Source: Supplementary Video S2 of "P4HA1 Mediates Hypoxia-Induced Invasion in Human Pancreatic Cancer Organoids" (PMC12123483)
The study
The authors grow organoids from surgically removed human pancreatic ductal adenocarcinomas, embed them in collagen I gel, and film them in normal (20%) or low (1%) oxygen to test whether oxygen level affects how the organoids behave in the gel. Organoids are later scored by outline shape and by whether single cells or groups of cells enter the gel.

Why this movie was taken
It is the low-oxygen (hypoxia) example; Video S1 is the normal-oxygen counterpart. The organoids appear to be unmodified; the patient line is not stated. Single panel, transmitted light (differential interference contrast, 10x objective), no fluorescent marker; grey levels do not report any molecule. 37°C, 5% CO2. There are 90 frames, about 60 min apart; the printed clock (h:min:s) runs from 0:00:00 to 89:01:20. The bar in the frames is labelled 200 µm, although the supplement's legend says 100 µm. Some objects lie out of focus.

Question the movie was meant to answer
What happens to the shape and border of the organoids, and to the gel around them, over about 89 h in low oxygen?

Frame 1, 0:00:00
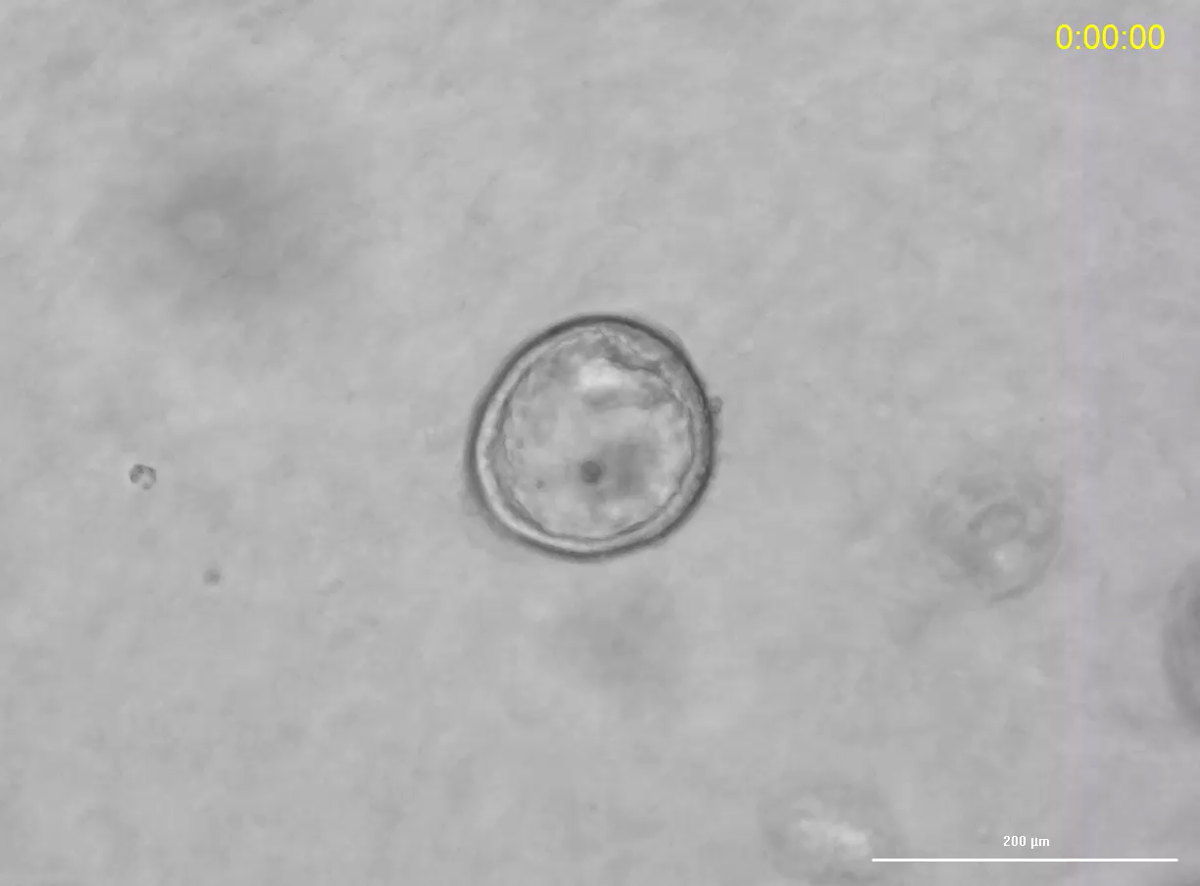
The tumour epithelium has organised itself into a closed cyst: a continuous wall of carcinoma cells surrounds a lumen, seen here as a smooth, nearly circular outer border with a paler interior. In pancreatic ductal organoids generally, cell-cell junctions seal such a wall, ion and fluid secretion inflates the lumen, and tension in the wall keeps it round. The dark body inside is probably shed or dying cells, though it could lie on the wall above or below focus.

Around it lies collagen I, the main fibrillar protein of this tumour's stroma. To enter it, cells generally have to pull on fibres, squeeze between them or cut them with proteases, either singly or as a cohesive group. The experiment asks whether 1% oxygen, which in many cells stabilises HIF transcription factors and shifts metabolism, adhesion and matrix remodelling, alters that behaviour.

At the start the organoid is intact and non-invasive. It measures about 160 µm across by the printed bar (half that by the legend), and its border carries no protrusions or strands, only a tiny body on one flank that could be a bleb or an attached fragment. The gel shows no visible tracks or aligned fibres. Neighbouring organoids lie out of focus, so their borders cannot yet be judged.

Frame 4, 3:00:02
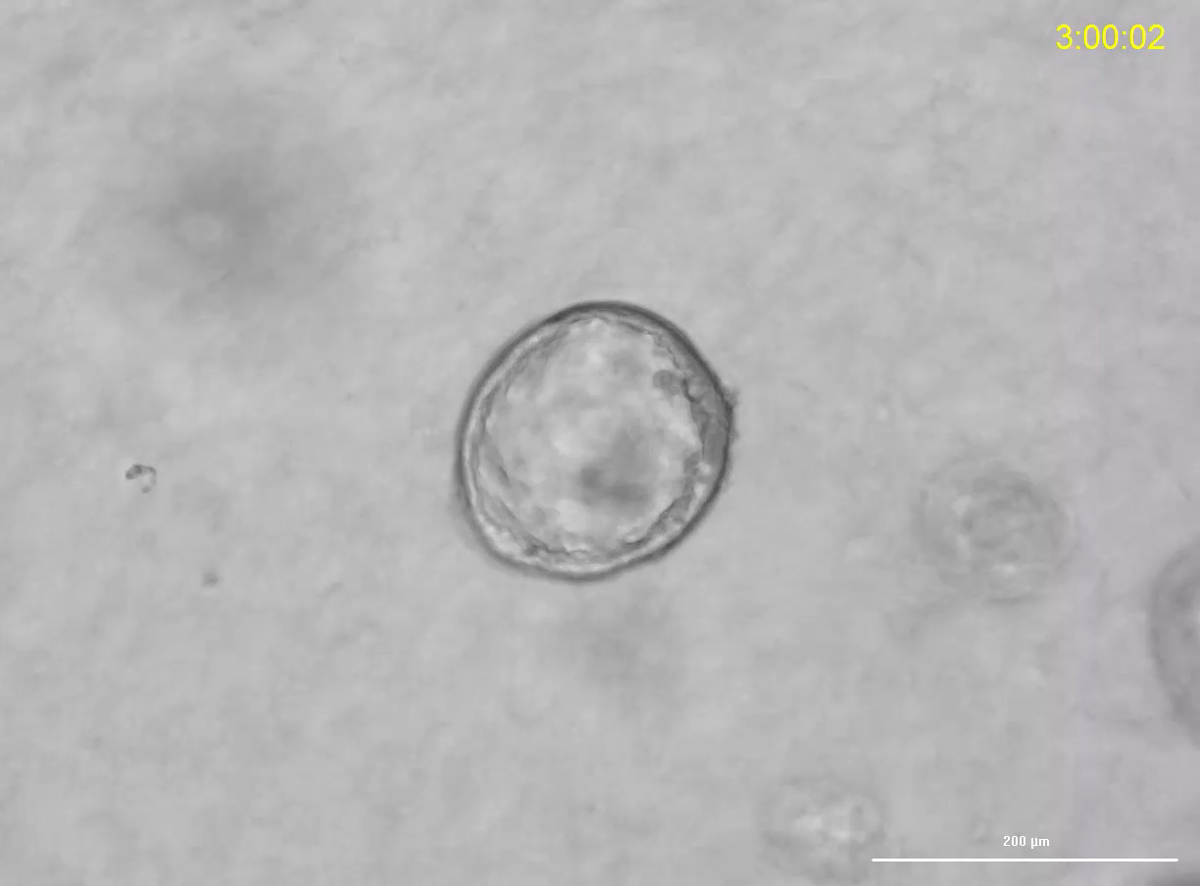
The organoid is inflating. Its outer diameter grows by roughly a tenth in three hours, from about 160 to 180 µm by the printed bar. For a near-sphere that is around 40% more volume, too much for cell division in so short a time, so fluid entering the lumen is the likelier driver. Human pancreatic duct organoids secrete ions and fluid into the lumen and so raise its pressure (PMC10307727), though osmotic swelling after a medium change or gel setting would look similar. The wall seems to thin along the flank away from the attached body, as expected if cells are being stretched, while the opposite flank stays thicker and uneven, with rounded cells bulging inward.

A dark body appears to shift across the interior toward that thicker flank, which supports loose cells or debris in the lumen, if it is the same body throughout.

The border bends slightly outward where the small body sits, but no cell or strand enters the collagen. In the normal-oxygen counterpart the cyst also widens early, by about a sixth over its first seven frames, so this swelling is not specific to low oxygen.

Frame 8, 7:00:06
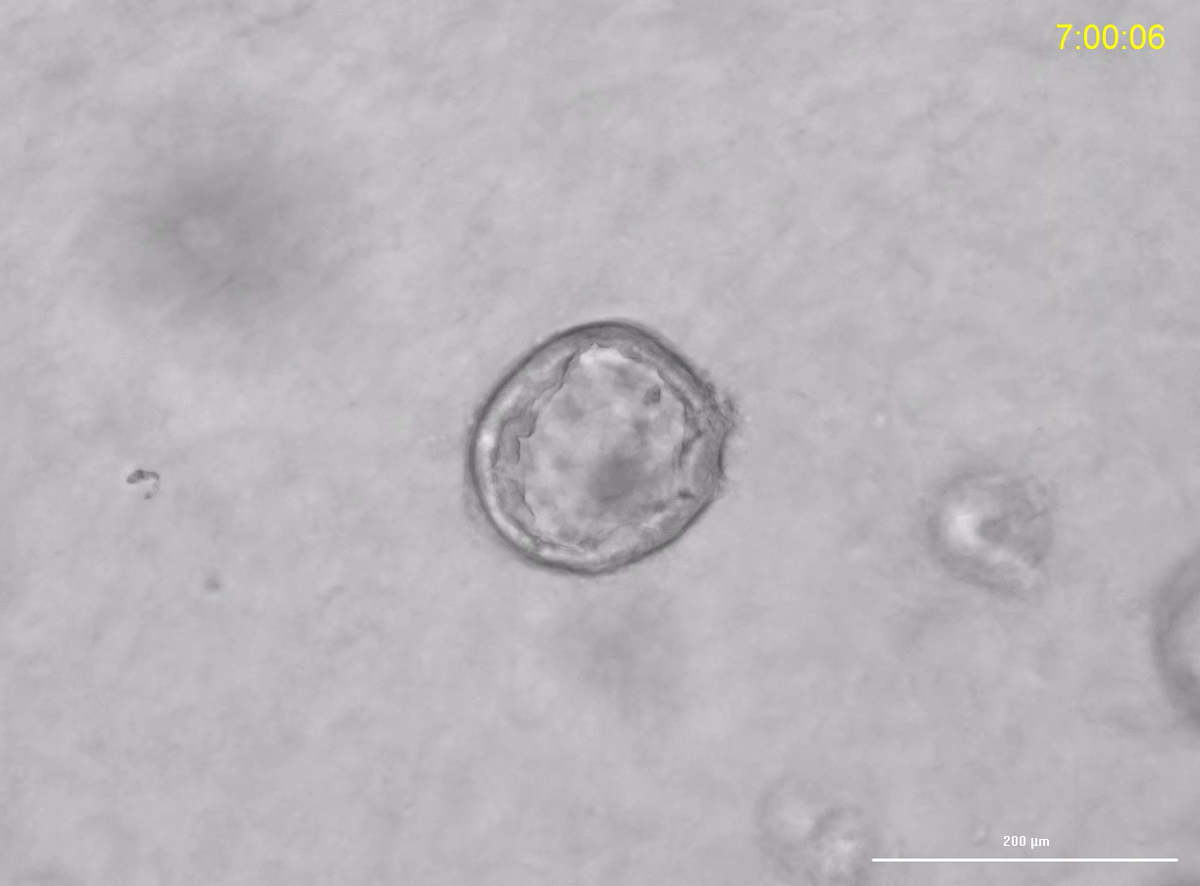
The organoid has stopped inflating and partly collapses. Its diameter holds near 180 µm (printed bar) until about 6 h, then drops within an hour to roughly 165 µm, a loss of about a fifth of its volume if near-spherical. The lumen narrows more than the outline and the wall thickens, as expected when stretched cells recoil and become taller. Such fast shrinkage points to fluid leaving the lumen, probably through a leak in the wall, perhaps helped by actomyosin contraction. Epithelial cysts elsewhere swell and deflate this way, but no breach is visible here.

The flank with the attached body behaves differently: it becomes ragged and puckered, its tip staying almost in place while much of the border retracts. It is probably anchored to collagen there, although local rupture with extruded debris would look similar. Short fine spikes around the border near 6 h may be protrusions or tugged fibres, but they do not persist. No cell has clearly entered the gel.

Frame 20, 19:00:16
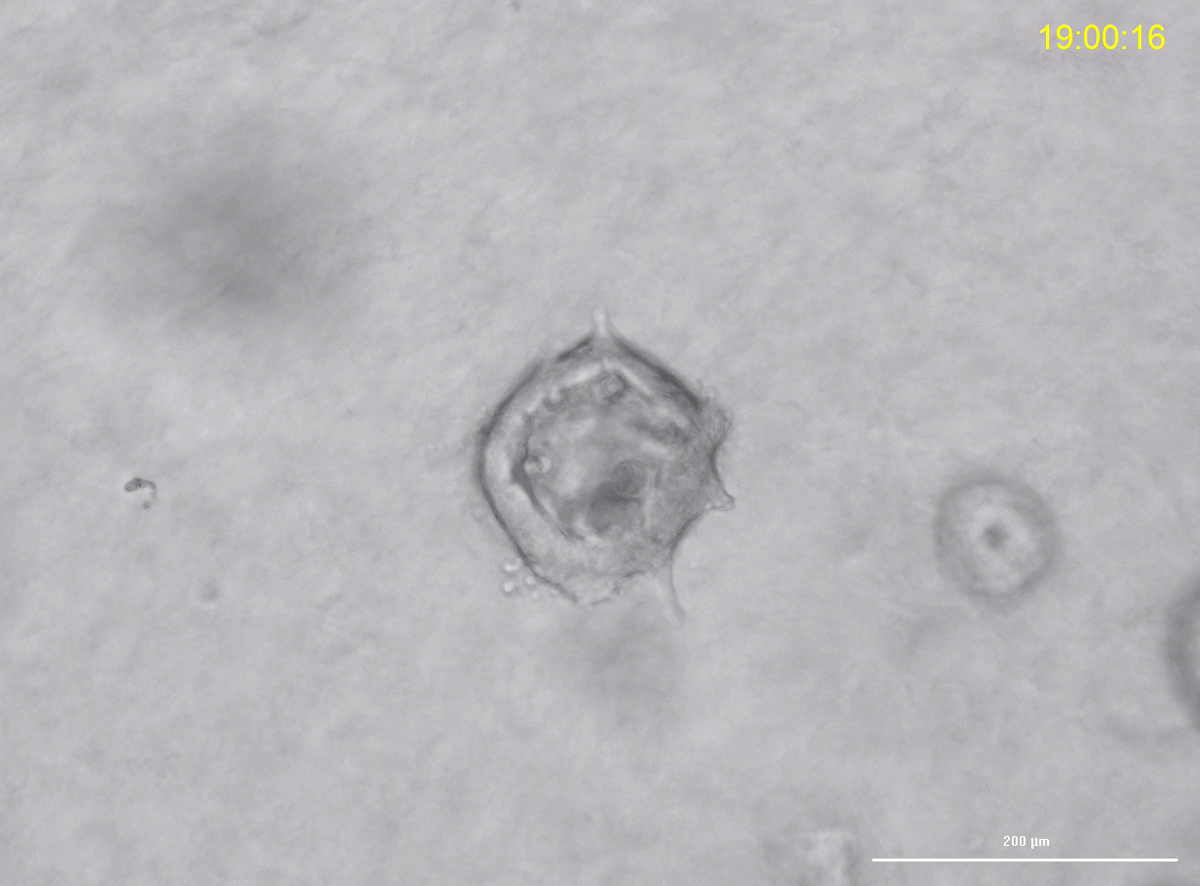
The carcinoma cells have switched from holding a smooth cyst wall to reaching into the collagen. A pointed protrusion is clear by 10 h beside the ragged flank, lengthens by 13 h, then partly shortens. A second grows nearby, at what can be called the far pole, into a slender process about 30 µm long (printed bar). At the opposite, upper pole, a rounded bulge precedes a thin spike at 19 h. The border between the tips straightens or curves inward, as expected if actomyosin pulls on a wall held by adhesions, probably integrin-based, to collagen. These look like exploratory, perhaps leading, cells: their bases remain joined to the epithelium, and no cell has clearly detached or entered.

The lumen keeps narrowing while the outer width barely changes, so the wall thickens. Fluid loss alone would shrink the outline too; cells are probably also becoming taller, rearranging or multiplying, although a focal shift could contribute. Small round bodies beside the border by 17 h are probably blebs or dying-cell fragments.

The gel shows no clear fibre alignment, but it is creeping: since 0 h its texture has moved about 12 µm beyond the upper pole and 6 to 7 µm beyond the far pole, in the same direction. Most of that is bulk drift or settling; the difference hints at slight compaction.

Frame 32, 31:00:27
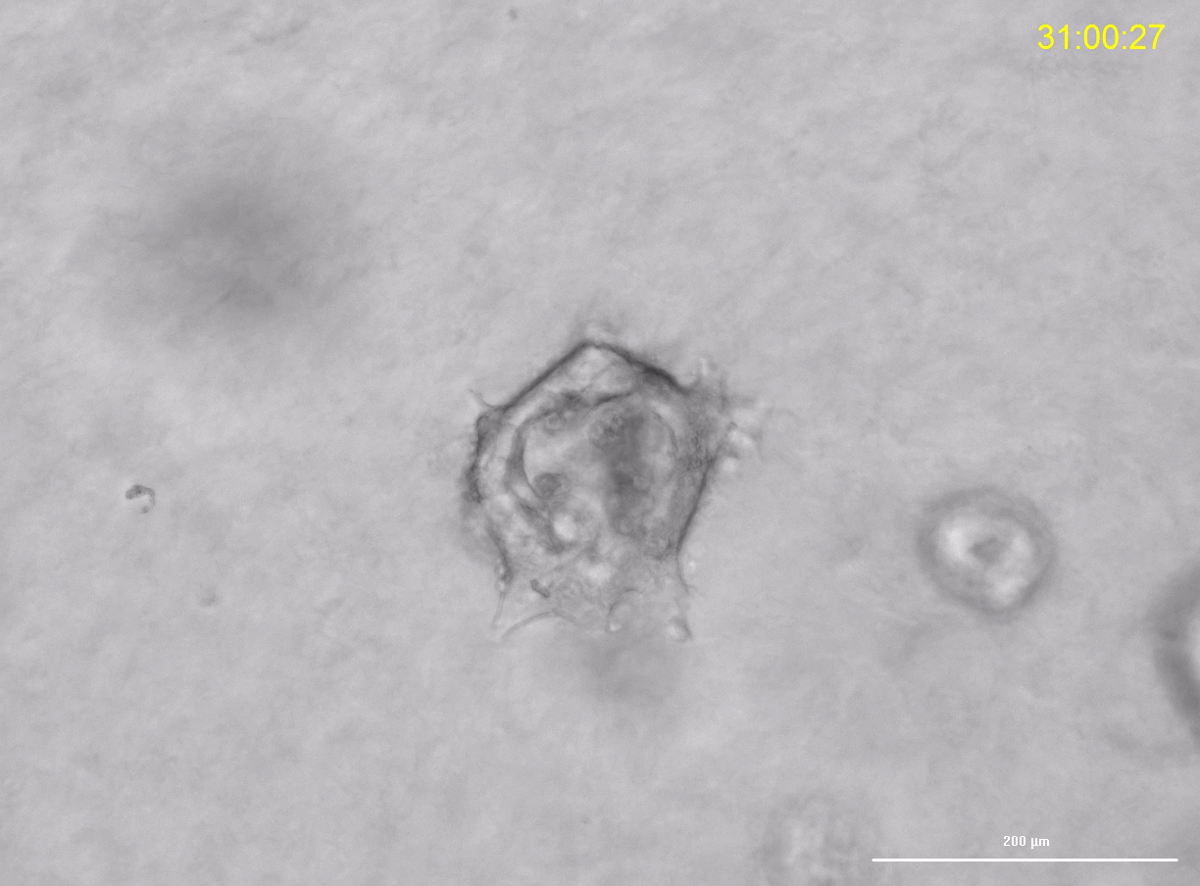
The carcinoma cells keep probing the collagen, but each process is short-lived; what builds up is the number of places where the wall reaches out. The upper-pole spike is gone by about 21 h. The slender process at the far pole carries a round body at its tip by 21 to 23 h, then pulls back by 25 to 27 h, leaving that body in the gel, probably a pinched-off bleb or membrane remnant. By 30 to 31 h a process reaches the same spot again, perhaps reusing a softened or opened path. The pointed protrusion on the ragged flank lasts until 28 h and is gone by 29 h, while new fine processes arise farther along that flank.

The far pole now spreads outward as a pale, scalloped sheet, and the outline becomes roughly pentagonal, as expected when a contractile epithelium hangs between anchors. The lumen becomes irregular and holds rounded bodies, probably shed cells or wall cells bulging inward. The tips remain joined to the wall: no cell has clearly entered alone, and no collagen alignment is visible.

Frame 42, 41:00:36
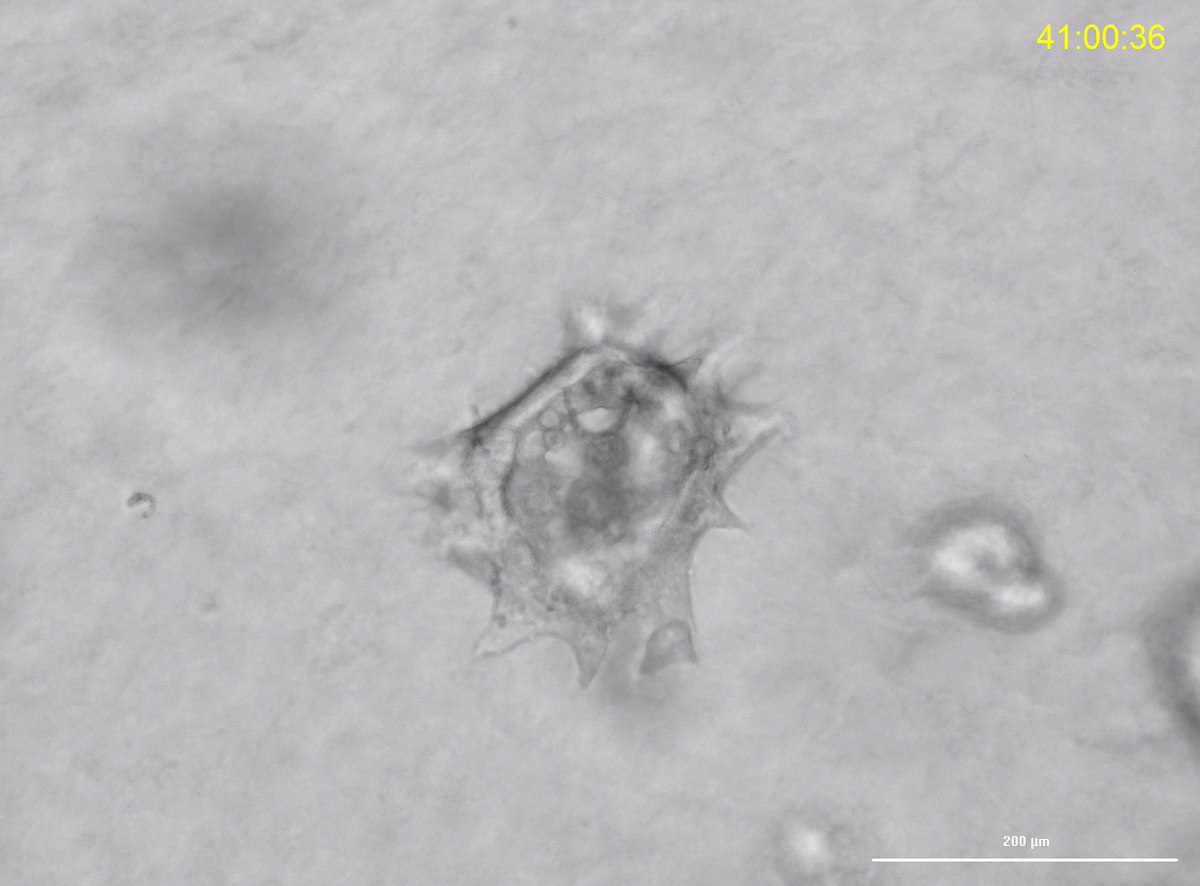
The carcinoma cells now reach into the collagen around most of the border and advance as a joined group at the far pole. The previously smoother flank bulges outward by 33 to 34 h and carries several processes by 38 h, and on the ragged flank they become longer and broad-based. At the far pole, a central process thins and lengthens until 39 h, then shortens by nearly 30 µm (printed bar) by 40 h while its base broadens. The net advance of about 30 µm since 31 h suggests that adhesion and traction draw the sheet outward despite retractions. Beside it, the sheet again reaches the round remnant left in the gel near 23 h, which has hardly moved, and at 41 h a wedge-shaped tip covers it. The wedge could be a leading cell or only an edge wrapped around the remnant; either way it appears joined to the sheet.

The lumen persists, so invasion does not require its loss, but by 41 h its inner border is blurred and crowded with rounded bodies, perhaps shed or reorganising cells. A neighbouring organoid also elongates into two lobes, so reshaping is not unique to this one.

The gel shows no clear fibre alignment. Its texture has now moved about 20 µm toward the organoid beyond the upper pole but only about 10 µm, away from it, beyond the far pole, so the field is compacting as well as drifting.

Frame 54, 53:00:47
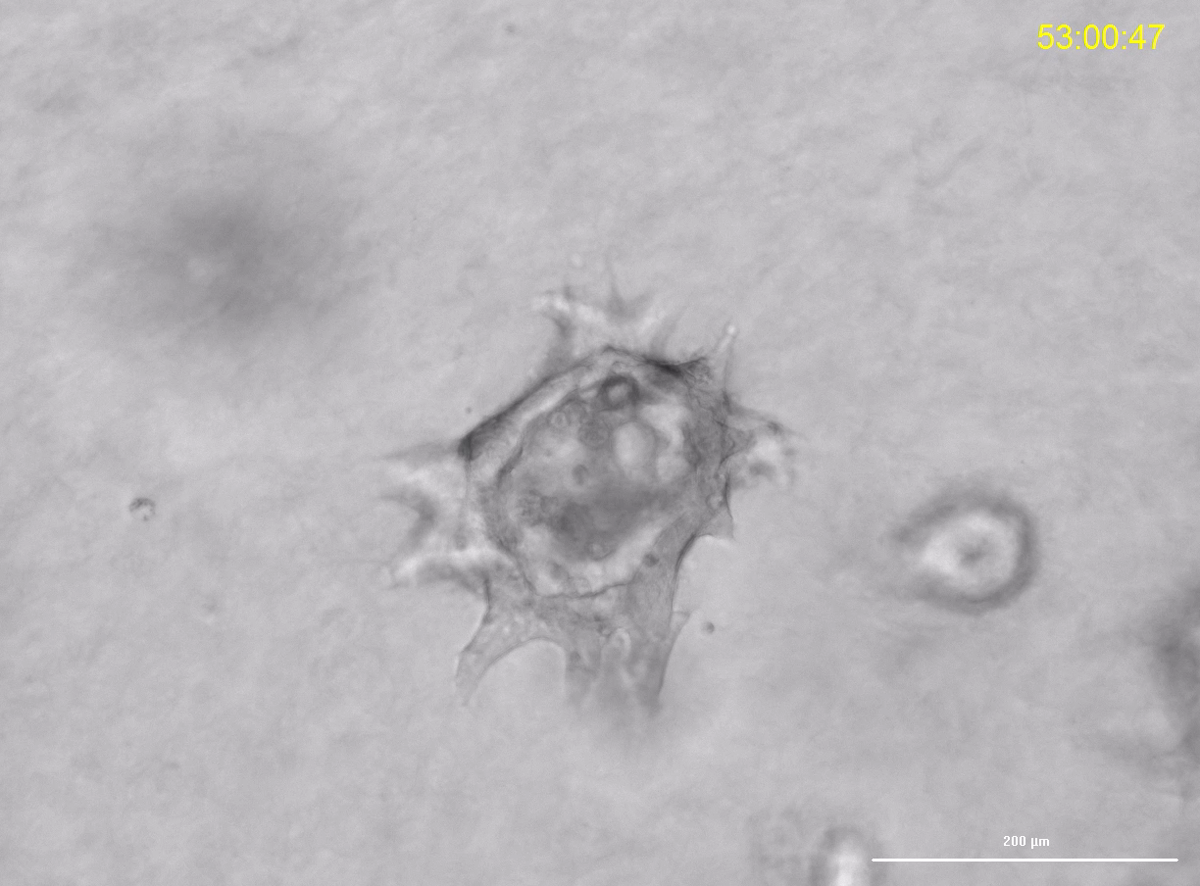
The carcinoma cells now invade the collagen mainly as joined strands. At the far pole, the wedge has become part of a column continuous with the wall by 42 to 43 h, and that column grows on past the round remnant, which is still visible at its edge at 44 h. The advance is therefore by attached cells, whether or not the wedge was a leading cell. The column and its neighbour broaden, while the strand nearest the smoother flank lengthens. The tips have gained roughly 15 to 35 µm since 41 h (printed bar), with concave borders between them, as expected if contractile cells pull between collagen anchors. Elsewhere probing remains reversible: processes on the ragged flank reach out, shorten by 48 h and extend again, while those on the opposite flank and upper pole make net gains.

The lumen's inner border is sharp again, so the earlier blurring was not lasting breakdown: the wall apparently stays closed while its outer cells invade. A round, pale compartment inside could be a vacuole or small secondary lumen.

A body about 6 µm wide separates beside a strand, probably a cell fragment rather than an invading cell. The neighbouring organoid is rounder again, so its two-lobed shape did not persist. The gel still shows no clear fibre alignment.

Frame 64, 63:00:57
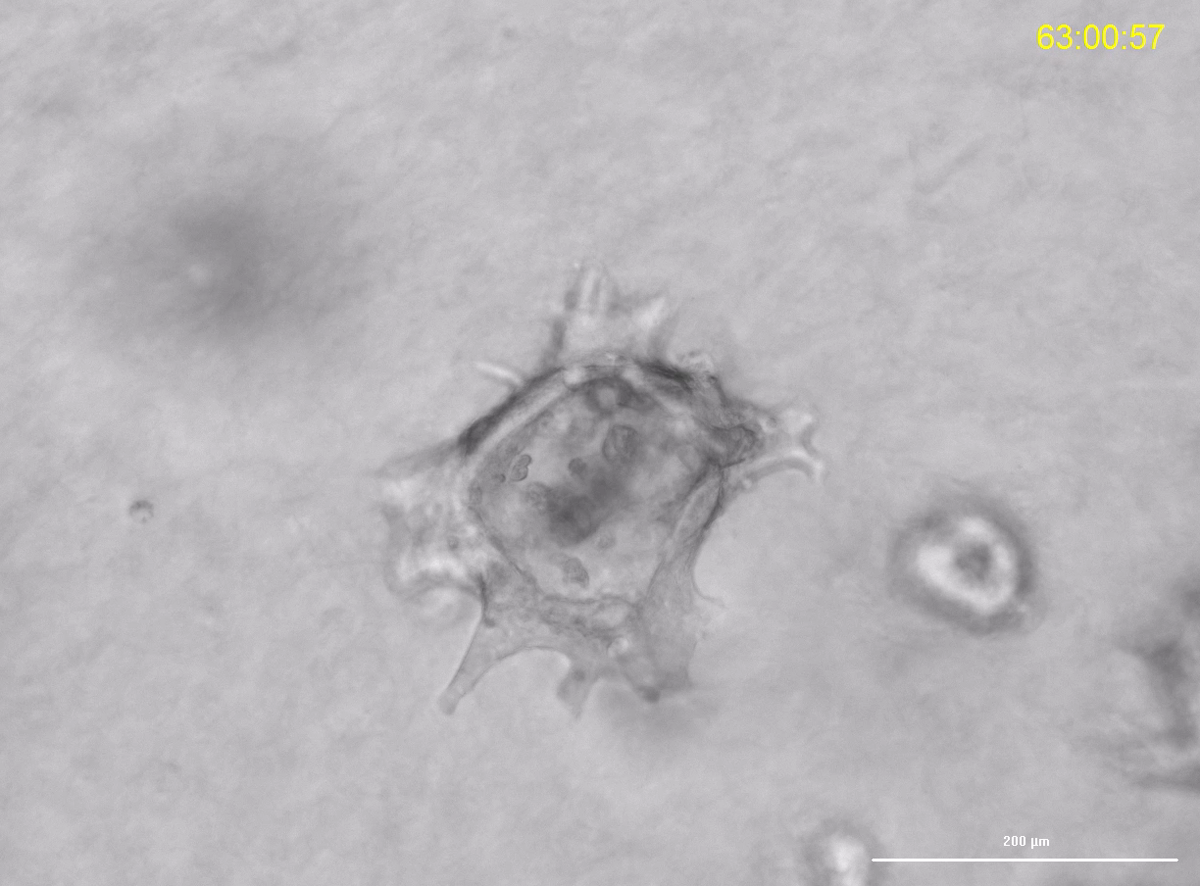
The carcinoma cells are remodelling their invasive strands more than lengthening them. At the far pole, one column spreads into a broad, ruffled front at 55 h, withdraws by 56 h and nearly disappears by 57 to 58 h, while the strand beside it thins and shortens repeatedly. The withdrawn column leaves a small, dark round body, probably a cell fragment, fixed in the gel about 45 µm (printed bar) from the older remnant of 23 h, so this is a new site. The column grows back from 59 to 60 h and reaches the new body by 63 h. Returning to an abandoned site, as cells also did at the older remnant, would fit reuse of an opened or softened path, though persistent local guidance, or simple regrowth in the same direction, would look the same.

Toward the round neighbouring organoid, a process peaks near 58 h, recoils, then forks on a thicker base, netting about 20 µm. Cells probably follow its leading tip. No cell clearly detaches.

The lumen stays open, perhaps slightly wider, and small irregular bodies become distinct inside, probably shed, dying cells. The neighbour remains round without clear strands, so invasion is uneven under the same oxygen. No fibre alignment is resolved.

